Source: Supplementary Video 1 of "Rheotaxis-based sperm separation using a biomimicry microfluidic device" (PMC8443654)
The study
The authors build a transparent PDMS-on-glass microchannel, 100 µm deep, with curved side pockets ("micropockets") along its walls, modelled on grooves of the fallopian tube. They pump raw human semen through it and film how sperm behave near the pockets.

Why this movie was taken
To record sperm motion next to one micropocket. It is a brightfield view through a 10x objective, single panel, no fluorescence. Small dark specks are sperm, live or dead, and debris; dark outlines are channel walls. Coloured lines are paths of individual sperm heads, apparently from the paper's manual ImageJ tracking; each colour is one track and does not report a cell property. Flow is probably on at about 2 µL/min, but neither flow rate, flow direction nor pocket zone is stated for this file. The paper recorded at 16 frames per second; whether this file keeps that rate is unsure. No clock or scale bar is visible.

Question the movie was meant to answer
How do individual sperm move in and around the micropocket, relative to its walls and to any flow in the channel?

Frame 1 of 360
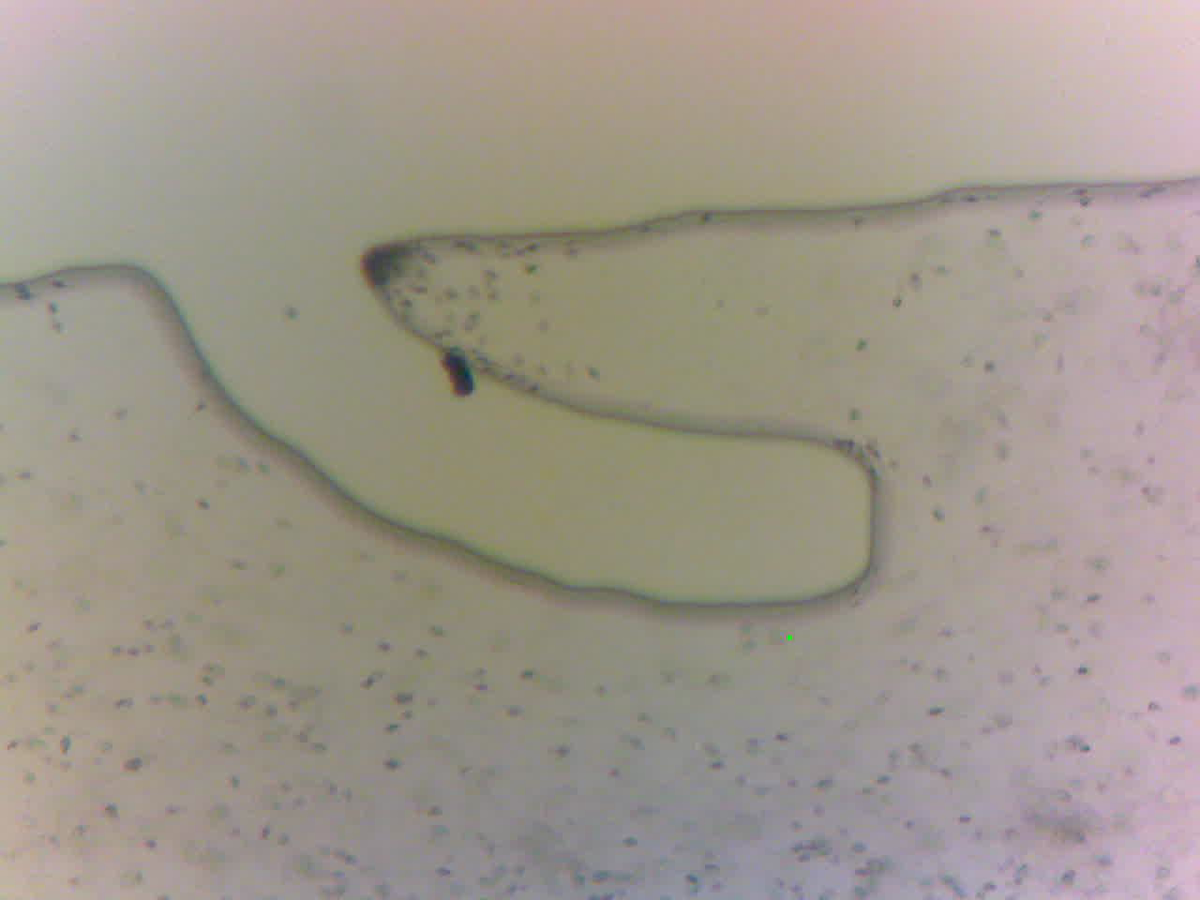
Human sperm in raw semen fill a channel that has a blind side pocket, a simplified fallopian-tube groove. The speck-free areas are probably solid PDMS. A rounded PDMS finger separates the main channel from a wedge-shaped pocket, which opens around the finger's blunt end and narrows to a closed tip.

Each sperm swims by dynein-driven bending of its flagellum, where viscosity dominates and drift stops almost as soon as beating does. In other studies, motile sperm gather at and follow walls, and near-wall shear turns them upstream (rheotaxis), while dead cells simply go with the flow. A blind pocket should be sheltered from through-flow, so cells deep inside would have to swim, diffuse or be left there during filling. The experiment asks whether sperm steer into such shelter, and by what route.

At this moment sperm-sized specks are plentiful in the channel, sparse in the pocket's middle, and crowded at its closed tip and along the adjoining walls. That pattern fits wall-following cells trapped in a corner, but settled dead cells or debris could produce it too. One still cannot show motility or flow direction. The first tracked sperm is only a point, in the channel just outside the finger near its blunt end, so its route is still open.

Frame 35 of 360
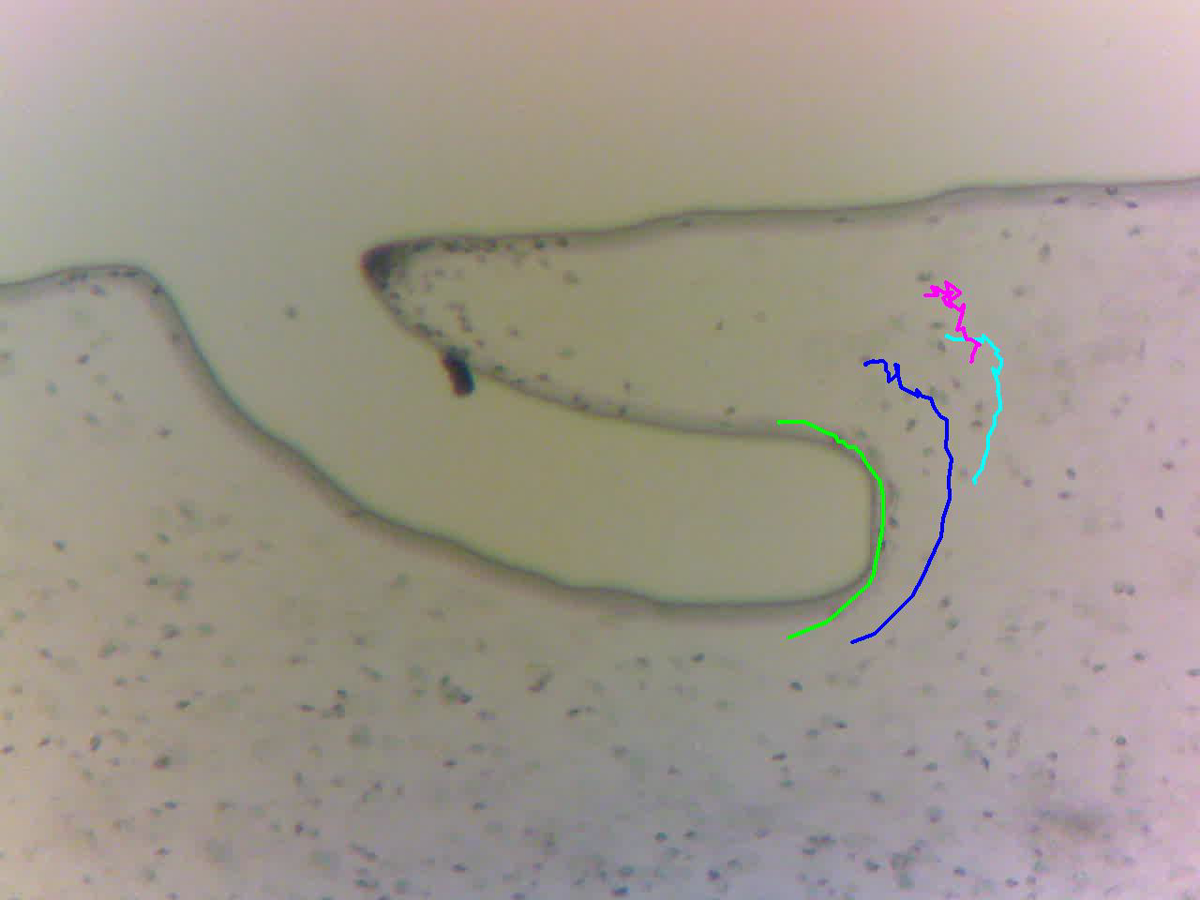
Sperm are moving from the channel into the pocket mouth, probably carried by fluid first and swimming more on their own as that push fades. Specks in the channel drift along the finger toward its blunt end and on past the mouth, so that is downstream, whereas deep in the pocket no common drift is evident. One track rounds the blunt end against the wall and reaches its pocket-facing side. A second makes a parallel arc well clear of the wall, so wall-following alone cannot explain the shared turn; streamlines bending into the opening could.

Both tracks advance fast at first, then slow several-fold past the bend. That fast leg is the least certain part: no clear cell is visible under it, and focused neighbours drift about four times slower. From the bend onward a sperm is visible at each track. The cell already in the mouth zigzags almost from the outset, probably through active swimming and changes of heading, though manual tracking adds jitter. Speed may therefore depend on position, with flow weakening toward a blind recess.

The wall-hugging cell continues deeper along the finger, consistent with boundary-following. No tracked cell has turned back.

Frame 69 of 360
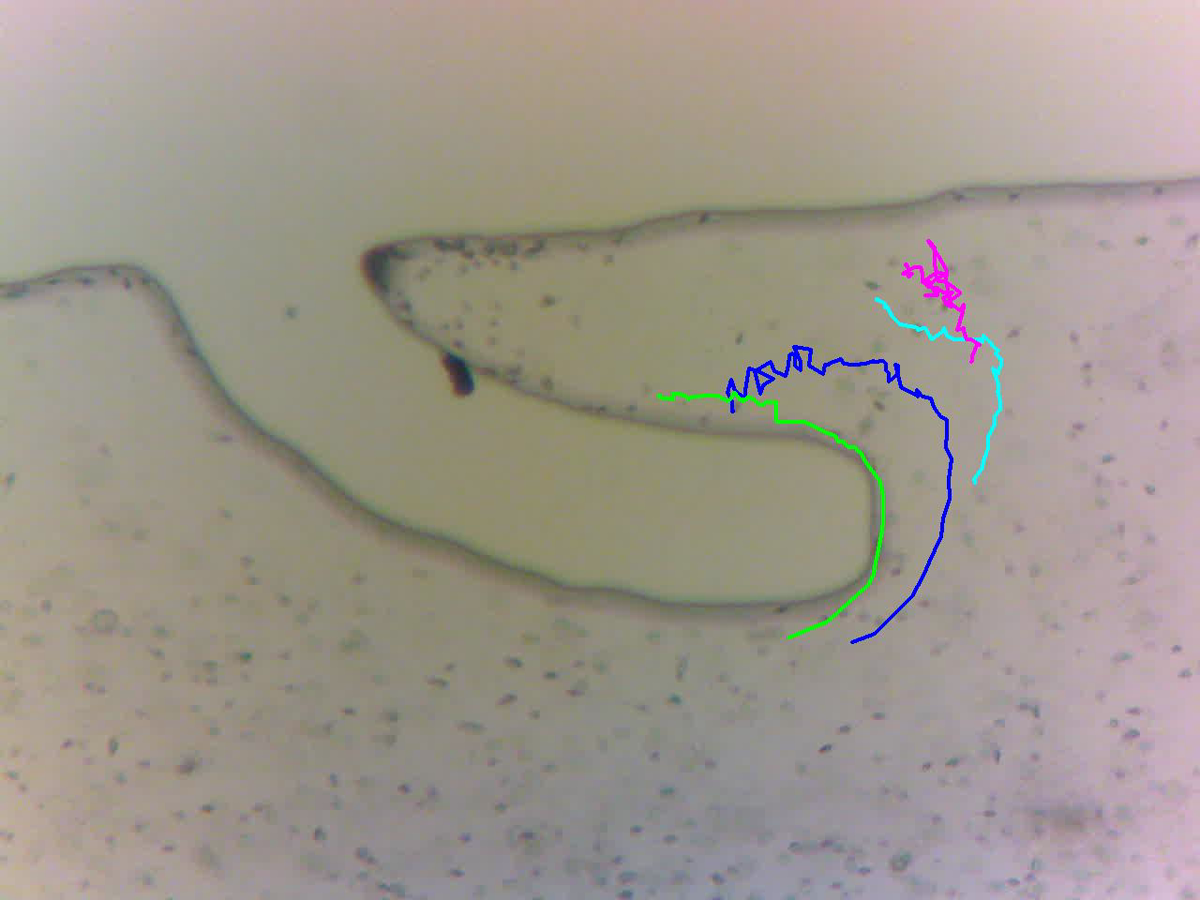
The tracked sperm are now mostly working their way into the pocket at slow, individual paces, which points to swimming taking over from the fluid's push. The cell along the finger steps slightly off the wall, then runs parallel to it and is the deepest of the four, so it may be guided by the wall without touching it. The second cell advances about as far, but by repeated zigzags and small reversals that bring it down toward the same wall. Its neighbour nearer the mouth moves smoothly and veers away toward the opposite wall.

The fourth cell goes back and forth in the mouth with little net gain, although the smooth swimmer passes close by. Position alone therefore no longer explains speed, as I suggested earlier; differences in motility or heading probably matter, though cells at different depths would also feel different flow.

Specks still crowd the closed tip while those in the channel have rearranged, consistent with shelter there. None of the four has left. Along the opposite wall, however, one untracked sperm runs inward while another wobbles outward through the mouth, so following a wall does not by itself set the direction of travel.

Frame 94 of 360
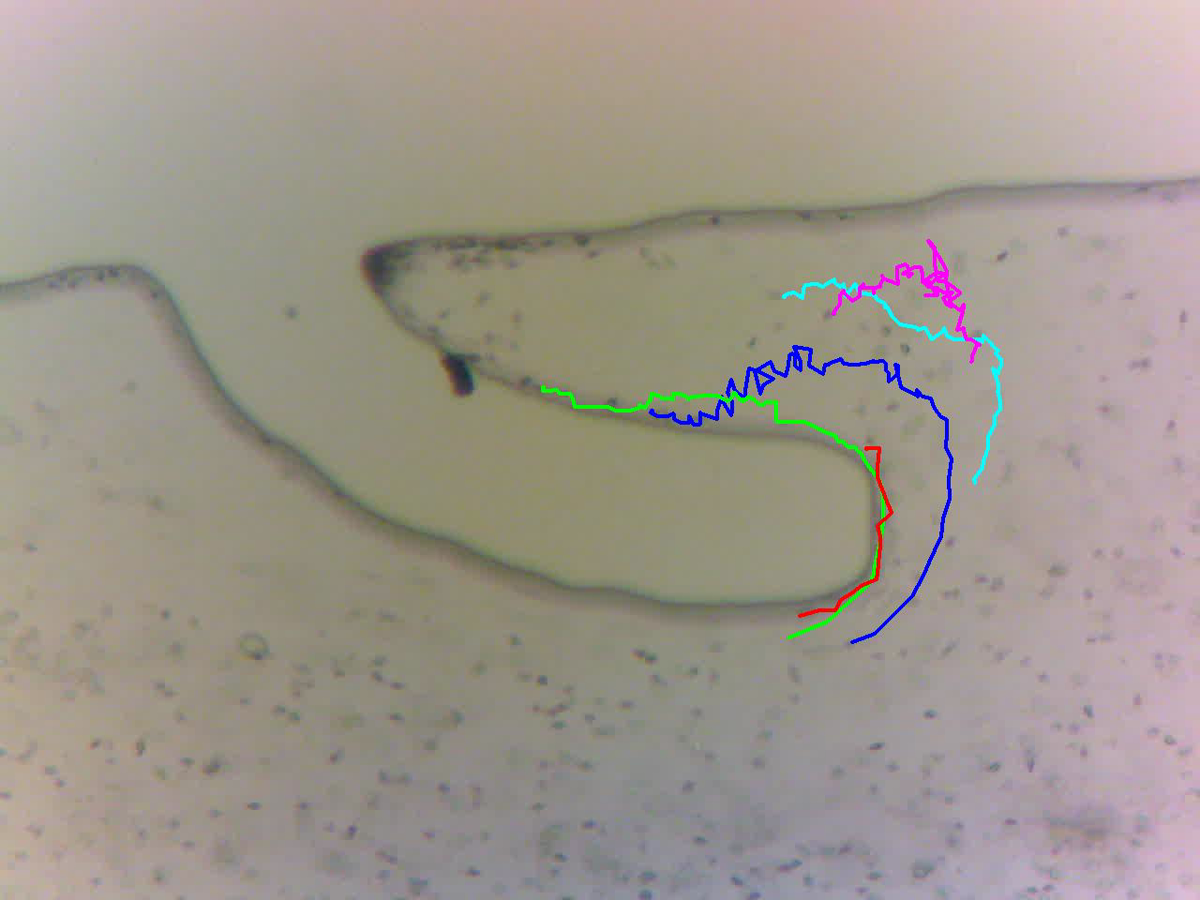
Sperm keep entering the pocket, and the finger wall now guides more of them. A fifth cell starts just outside the blunt end and rounds it against the wall, almost retracing the first cell's path, so that route is repeatable. It moves about three times faster than the cells already inside, which again fits stronger flow at the mouth, though flow and swimming cannot be separated here.

Inside, the first cell meets the finger wall again and follows it toward the closed tip. The zigzagging cell reaches the same wall and turns along it, as expected if steric contact and near-wall hydrodynamics align a swimmer with a surface. The smooth swimmer instead levels off in mid-pocket, so a wall is not required for inward progress.

The cell that dithered in the mouth now advances too, so its stall was temporary rather than a sign of fixed poor motility. The four inner cells make similar inward progress. Steady through-flow could not produce that in a blind pocket, but slow recirculation, residual filling or the choice of cells to track might contribute.

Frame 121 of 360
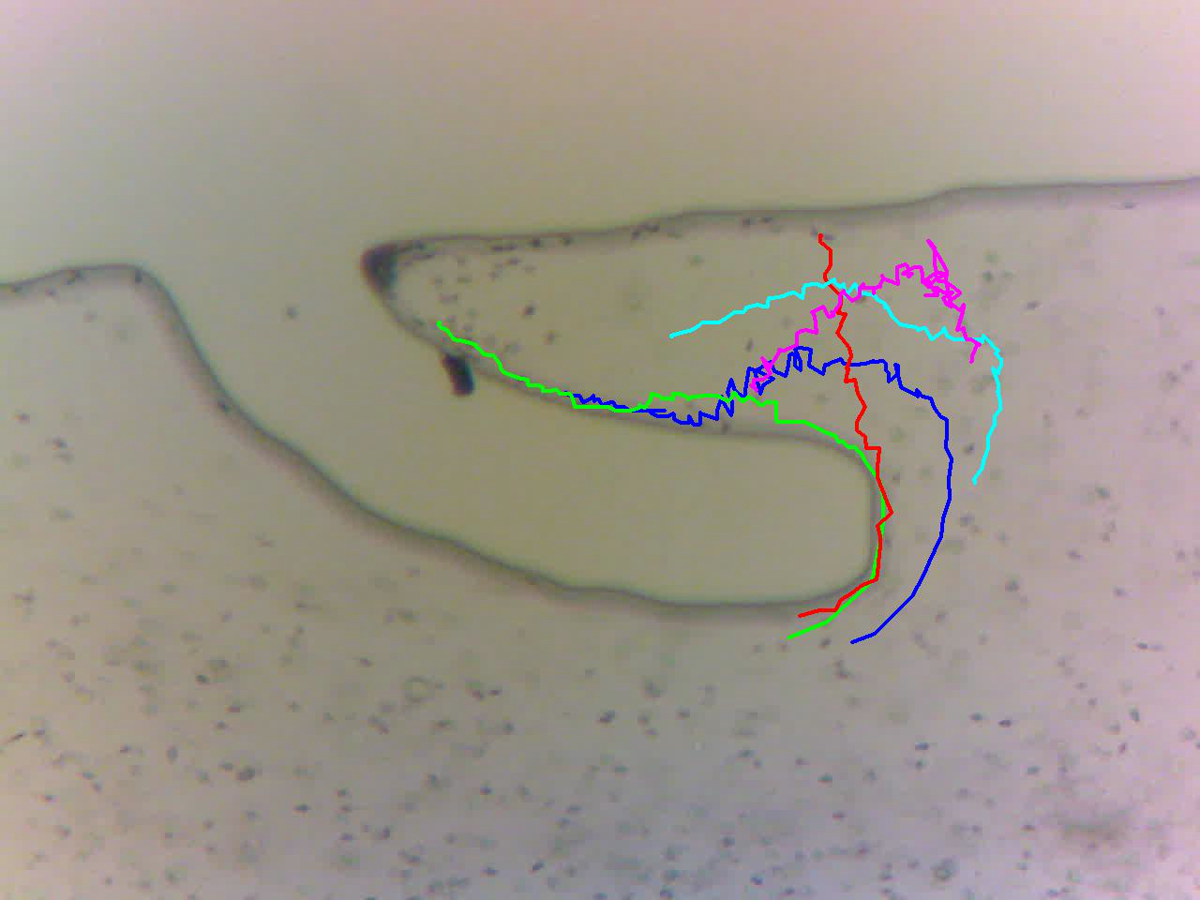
The sperm now steer apart under largely their own power. The fifth cell does not repeat the first cell's route as I expected: where the finger's blunt end curves into the pocket, it leaves the wall and crosses almost straight to the opposite wall. In other studies, sperm often detach from strongly convex walls because they keep their heading as the surface turns away. It also cuts across paths along which others moved inward, so one steady current cannot easily explain all the routes, although depth or changing flow could contribute.

The first cell follows the finger wall around toward the crowded tip, and the zigzagging cell now trails it with a smoother path, consistent with wall guidance. The smooth swimmer keeps pace in open fluid, bending toward the finger.

The cell that had dithered in the mouth advances, then stalls again near the zigzagging cell's earlier detour, perhaps from intermittent turning or weak local flow. No tracked cell has left the pocket.

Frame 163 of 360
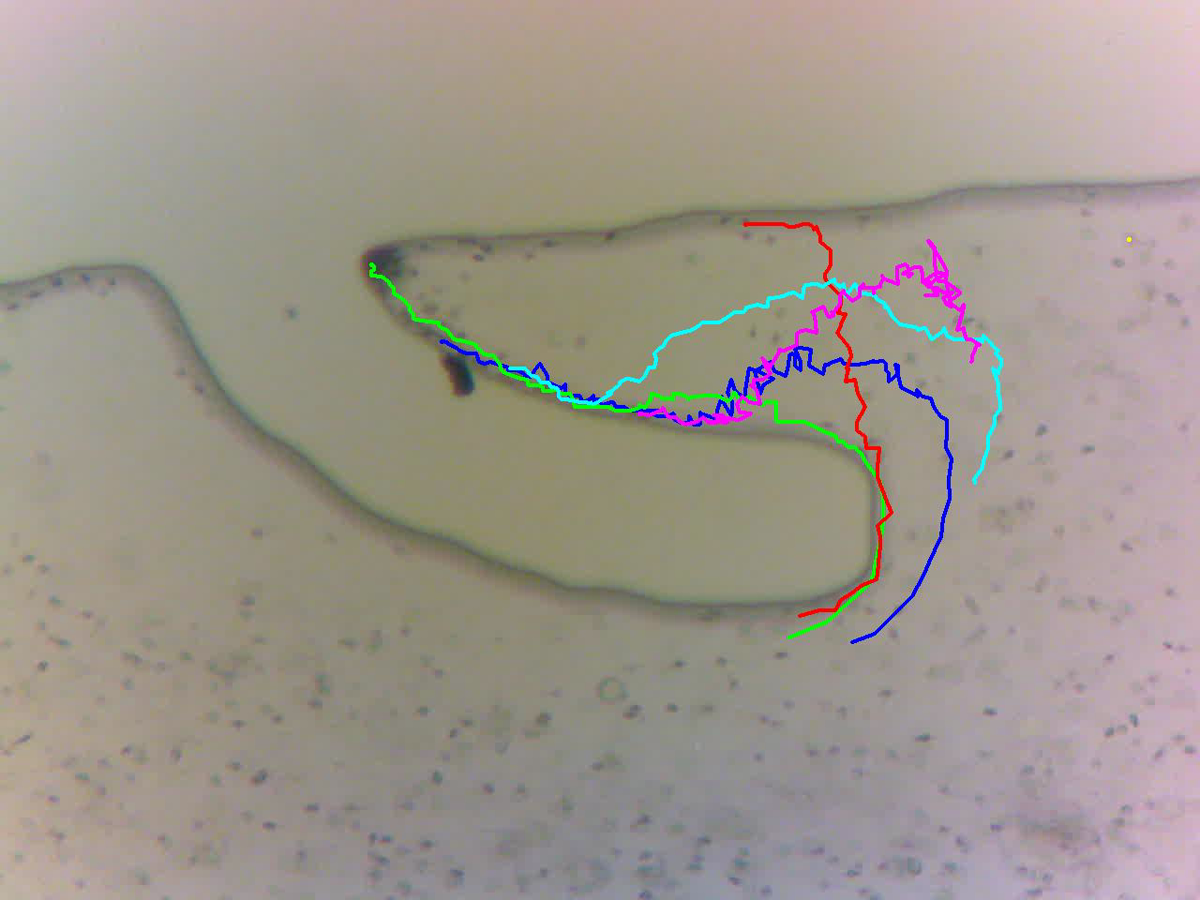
The pocket walls now collect all five tracked sperm and steer each toward the closed tip, but the same walls also lead other sperm out. The fifth cell, which crossed open fluid, meets the opposite wall, turns almost at a right angle and creeps inward along it. A small file of untracked sperm passes it going the other way, from the crowded inner pocket toward the mouth. The smooth swimmer swerves from mid-pocket to the finger wall and turns inward too, joined by the cell that had dithered, whose second stall also proves temporary. Each was already leaning tipward on arrival, so alignment with the wall could explain the turns without a chemical cue. The outward file fits this: a wall holds a swimmer to whichever direction it took. The shared inward choice of the five might reflect which cells were tracked.

The first cell reaches the tip and its track stops advancing, with only a small hook, probably hemmed in by converging walls and crowded cells; its flagellum may still be beating. The zigzagging cell briefly leaves the wall and returns, so wall-holding is reversible. Specks near the tip also change places, so some of that crowd is mobile rather than settled debris. A sixth track begins far out in the mouth, near the opposite wall.

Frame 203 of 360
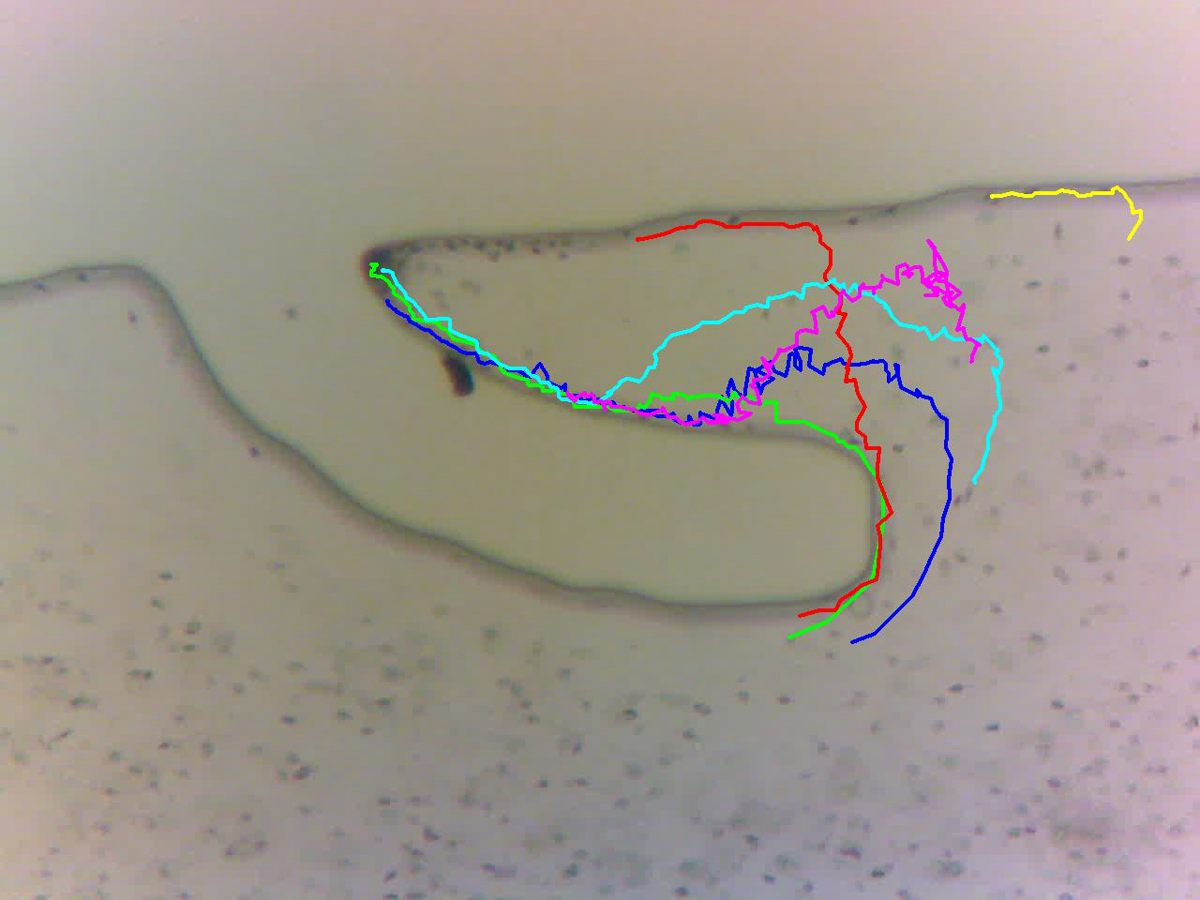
Sperm now travel both ways along the wall opposite the finger, so the pocket is not simply drawing cells in. A round body in the channel, probably a round cell or droplet that cannot swim, drifts to the finger's blunt end and speeds up together with the specks around it, as the flow itself quickens. That makes it a plausible flow tracer and confirms which way is downstream.

The sixth sperm darts to the opposite wall, turns sharply and follows it toward the pocket, slowly at first and then faster. Specks a little farther from that wall keep drifting downstream, so no eddy is visible there and the cell is probably swimming against the local flow. Rheotaxis is possible, but wall alignment alone may explain it, especially as untracked sperm from the inner pocket follow the same wall outward. The fifth cell creeps inward past them.

Along the finger, the smooth swimmer overtakes the zigzagger and nears the tip, as individual swimming speeds would allow. The once-dithering cell trails. The first cell only jiggles at the tip, while untracked specks again line the wall opposite the finger there, so the crowd is still rearranging.

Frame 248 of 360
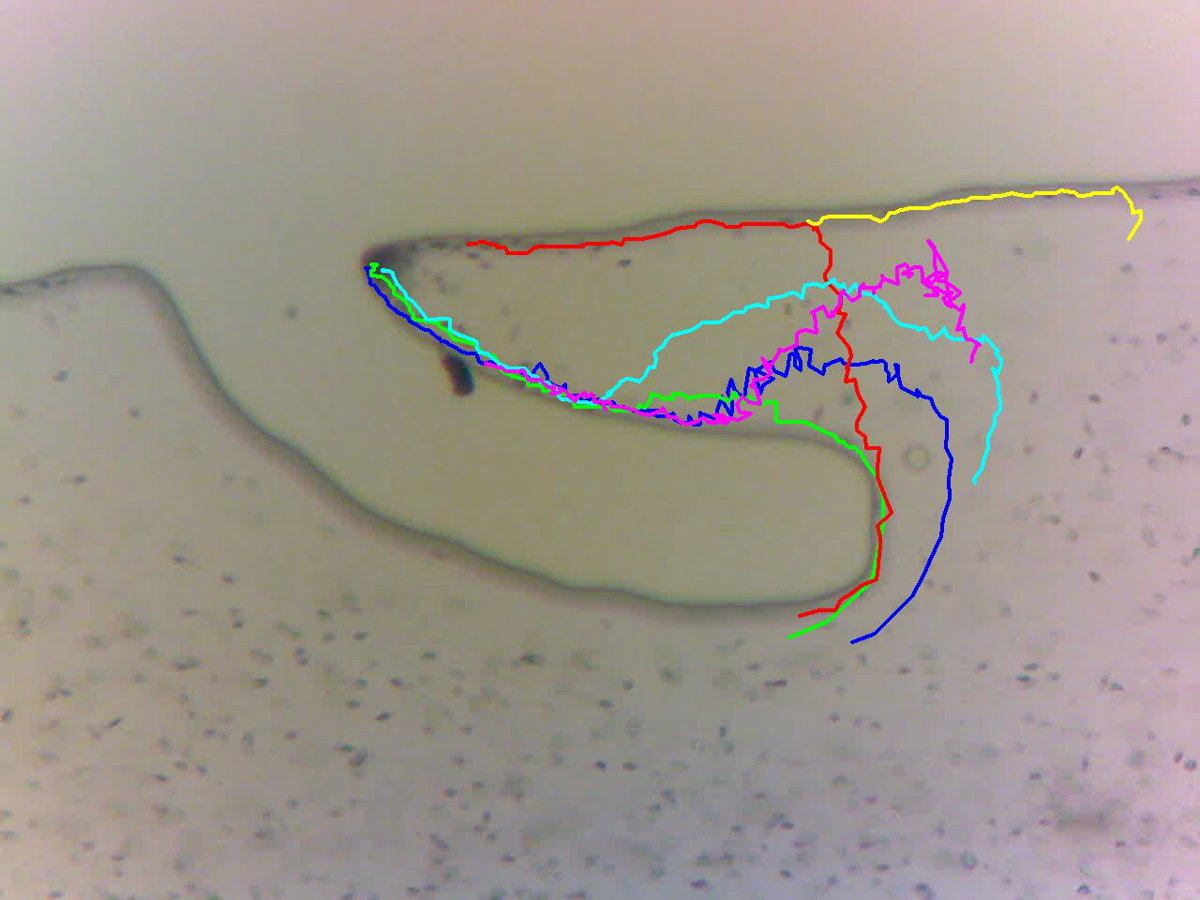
The flow in the channel weakens sharply, and swimming shows up against it. The round body, probably carried passively, rounds the finger's blunt end into the mouth, slows several-fold, then creeps across the mouth and slightly away from the pocket. Specks throughout the channel slow at about the same moment, so much of its stall is the pump's push dropping rather than the mouth being sheltered. It still shows that fluid does not carry this body deeper.

Along the opposite wall, the sixth sperm moves steadily inward to about where the fifth landed. It does not slow with the channel, and specks near that wall still drift downstream. The sixth and fifth cover similar distances despite being in the mouth and deep in the pocket. All this fits self-propulsion along a guiding surface better than a local eddy. Meanwhile untracked sperm from the inner pocket pass the sixth in the other direction on the same wall and move out through the mouth. The fifth slows for a while as it nears the crowded tip.

The zigzagging cell reaches the tip, where the tracks of the first cell and the smooth swimmer barely advance, probably hemmed in. No tracked cell has left, but the outgoing sperm show that the pocket does not hold every cell.

